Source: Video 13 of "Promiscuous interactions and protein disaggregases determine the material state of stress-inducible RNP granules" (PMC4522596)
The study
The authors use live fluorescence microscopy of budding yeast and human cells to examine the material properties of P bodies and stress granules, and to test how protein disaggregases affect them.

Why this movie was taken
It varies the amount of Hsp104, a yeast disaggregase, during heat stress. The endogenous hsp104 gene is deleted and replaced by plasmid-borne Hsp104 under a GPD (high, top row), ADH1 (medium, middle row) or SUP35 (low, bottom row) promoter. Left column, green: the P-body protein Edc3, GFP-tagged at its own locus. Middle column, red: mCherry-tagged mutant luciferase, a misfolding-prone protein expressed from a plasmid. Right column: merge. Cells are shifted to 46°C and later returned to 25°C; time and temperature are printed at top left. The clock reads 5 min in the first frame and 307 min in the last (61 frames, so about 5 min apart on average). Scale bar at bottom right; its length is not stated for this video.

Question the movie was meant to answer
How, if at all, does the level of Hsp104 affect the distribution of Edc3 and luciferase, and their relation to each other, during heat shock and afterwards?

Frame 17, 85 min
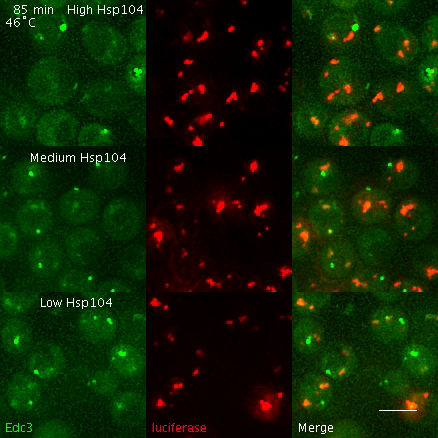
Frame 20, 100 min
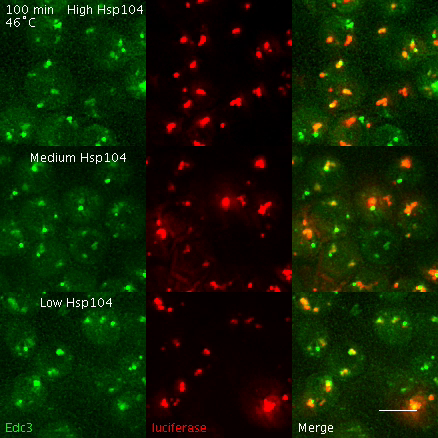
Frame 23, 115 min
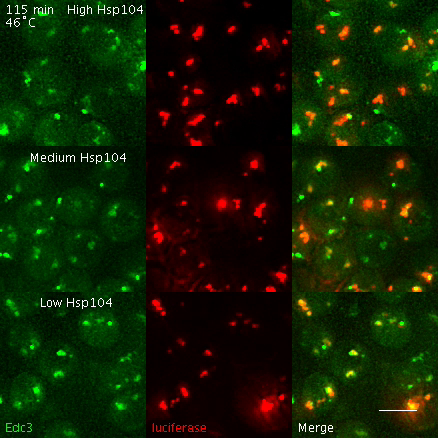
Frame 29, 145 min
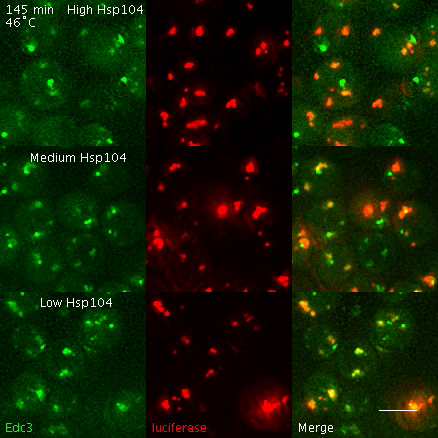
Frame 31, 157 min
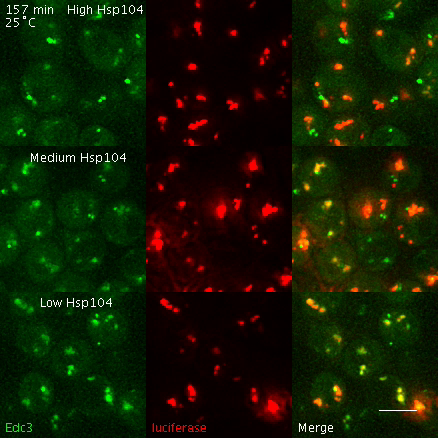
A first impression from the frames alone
Luciferase deposits are nearly frozen in place at 46°C, while free Edc3 bodies move, and deposits start moving again after cooling. Seen: between 85 and 157 min the constellation of luciferase deposits is almost unchanged, while Edc3 bodies in the same high-Hsp104 cells change place between frames. By 167 to 182 min at 25°C high-Hsp104 deposits have regrouped. Rearrangement looks later in medium and low cells, by roughly 187 to 202 min. Established: aggregates can be tethered to organelles or the cytoskeleton, and severe heat lowers cytoplasmic mobility in yeast. Inference: heat may halt deposit transport or stiffen the cytoplasm for large solids but not for P bodies, and Hsp104 dose may affect how soon motion returns. The notes recorded the static phase but did not treat it as a separate mobility state.

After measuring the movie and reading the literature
Misfolded-protein clumps stop moving during severe heat
In one movie of yeast held at 46°C, clumps of a misfolded protein mostly stay in place from one five-minute frame to the next and shift more before and after the heat; whether separate P bodies truly keep moving meanwhile is less certain.

Limits first. The tests that would give a cause (inert tracer, organelle and actin markers, fast 3D imaging, viability, repeat fields) are absent, and whether dim Edc3 bodies were missed by the detector was not checked. Each dose is one field.

The firm part is the arrest. At 46°C, 473 of 597 luciferase observations stay within 0.33 µm over 5 min, against 111 of 289 at 55-80 min (38°C) and 154 of 309 in the first half hour at 25°C; chance is below 0.05. Motion beyond a rigid cell shift fell in 6 of 6 cells that could be fitted before and during 46°C. The hold tightens over the hour, most plainly in Low.

Release on cooling is real on average but uneven. It is clear in 3 of the 6 cells, slight in 1 and absent in 2, and several rest on few frame pairs. High regains its pre-heat persistence at once (0.33 against 0.34); Medium and Low regain part (0.58, 0.60), starting just as early, so the reported delay is not supported. Later measures disagree: by inter-deposit distance the doses overlap at 182-222 min, and High tile correlation returns to near its 46°C value at 227-262 min.

The Edc3 contrast is weaker than stated. Only 95 of 261 free Edc3 observations persist at 46°C, and in High cells bright bodies are visibly elsewhere beside an unchanged red pattern. But linked free bodies step about as little as deposits late at 46°C, and free Edc3 becomes steadier with heat in Medium and Low. One Medium cell without visible luciferase has static Edc3 foci, 27 of 32, suggesting that static Edc3 belongs to the S class labelled in Figure 7E. That is one cell.

Other movies are divided. Ubc9ts Videos 8 and 9 agree, with dissolution as a confound. Luciferase Video 7 is not released early, and starvation Video 10 is static without heat. In Video 12 Δhsp104 Edc3 stays frozen at 25°C (0.93-0.95), so cooling alone is not enough there, but dead cells would look the same.

The passages and Figure 7 that I read do not report movement; Figure 7 supplements 1-3 remain unopened. Published work already has energy-depletion arrest, organelle-associated 46°C granules and stationary heat-induced aggregates. What is left is the temperature-linked drop in displacement: a new case of a known kind, cause untested.

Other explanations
1. Whole-cell rotation or drift makes the regrouping at 25°C. For: median rotation up to 19° in recovery; 2 of 6 fitted cells show no excess motion beyond a rigid shift, and tilt in 3D changes projected distances. Against: change in inter-deposit distance rises 1.30 to 3.26 px in High, 0.90 to 1.61 Medium, only 0.71 to 1.01 Low. 0.2 as main cause in High, 0.4 in Low.
2. Coarsening slows deposits. Against: High deposits step 3.55 px again at 25°C. 0.1.
3. General slowing of the cytoplasm at 46°C. For: free Edc3 also steadier in Medium and Low. Against: not in High, where bodies relocate. No tracer. 0.35.
4. Tethering to organelles plus halted transport. For: 46°C granules associate with ER and mitochondria in print. Untested here. 0.3.
5. Low free-Edc3 persistence reflects dissolution, reformation or missed dim spots and not travel. Not separable at 5 min. 0.5 for a substantial share.
6. Display or detection artefact for luciferase. Same detector finds motion before and after. 0.05.
7. Dose difference is field difference or dying cells. Not excluded, one field per dose. 0.55.

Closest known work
Nearest opened: PMC8153170 (passages): 46°C yeast stress granules associate with ER and mitochondria, clear with Hsp104 help, and a listed video shows granules moving with P-body marker Dcp2 after 42°C. Left as new: the drop in deposit displacement during 46°C and its rise on cooling.
PMC4850707 (opened, passages): energy depletion and acid pH cut mobility of organelles and tracers; heat is named only as a cause of acidification. Same kind of arrest, other stress.
PMC4117435 (opened, passages): Hsp104 aggregates after 42°C, citing Zhou et al. that many look stationary while others move ballistically. So static heat-induced deposits as such are known; it is not about 46°C versus cooling.
PMC4635334 (opened, passages): coalescence and Hsp104-dependent clearance of heat-induced Q-bodies.
PMC10312499 (opened, passages): P-body formation raises particle diffusivity in glucose starvation; opposite direction.
PMC10342647 (opened, passages): aggregate foci at 42°C, no mobility found.
PMC4811765 (not opened, abstract): starvation confines mRNPs and chromatin.

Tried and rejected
Raw panel correlation: drift-sensitive. 'All free Edc3 moves': rejected, one luciferase-free cell has static foci, and linked free bodies step little. Release in that same cell is not clean either: 5/16 persistent at 25°C, but its tile correlation stays 0.5-0.86 over most 25°C frames. 'Medium and Low resume only after 187 min': rejected. Size-dependent slowing: rejected by renewed motion in High.
Measurements against continued motion after cooling: High inter-deposit distance change falls to 1.46 px at 182-222 min, close to the 46°C value of 1.30, and doses then overlap (1.46, 1.20, 1.37); High tile correlation at 227-262 min returns to 0.85, near the 46°C 0.87-0.90, and at 20 min is 0.80, equal to late 46°C. Persistence over the same time stays low in High (0.29-0.45), so the measures disagree. High right cell shows 1.61 then 0.82 px at 25°C, low for a High cell.
Green tile correlation mixes Edc3 classes: steady in High (0.55, 0.49 at 46°C) but rising in Medium and Low (to 0.76, 0.84).

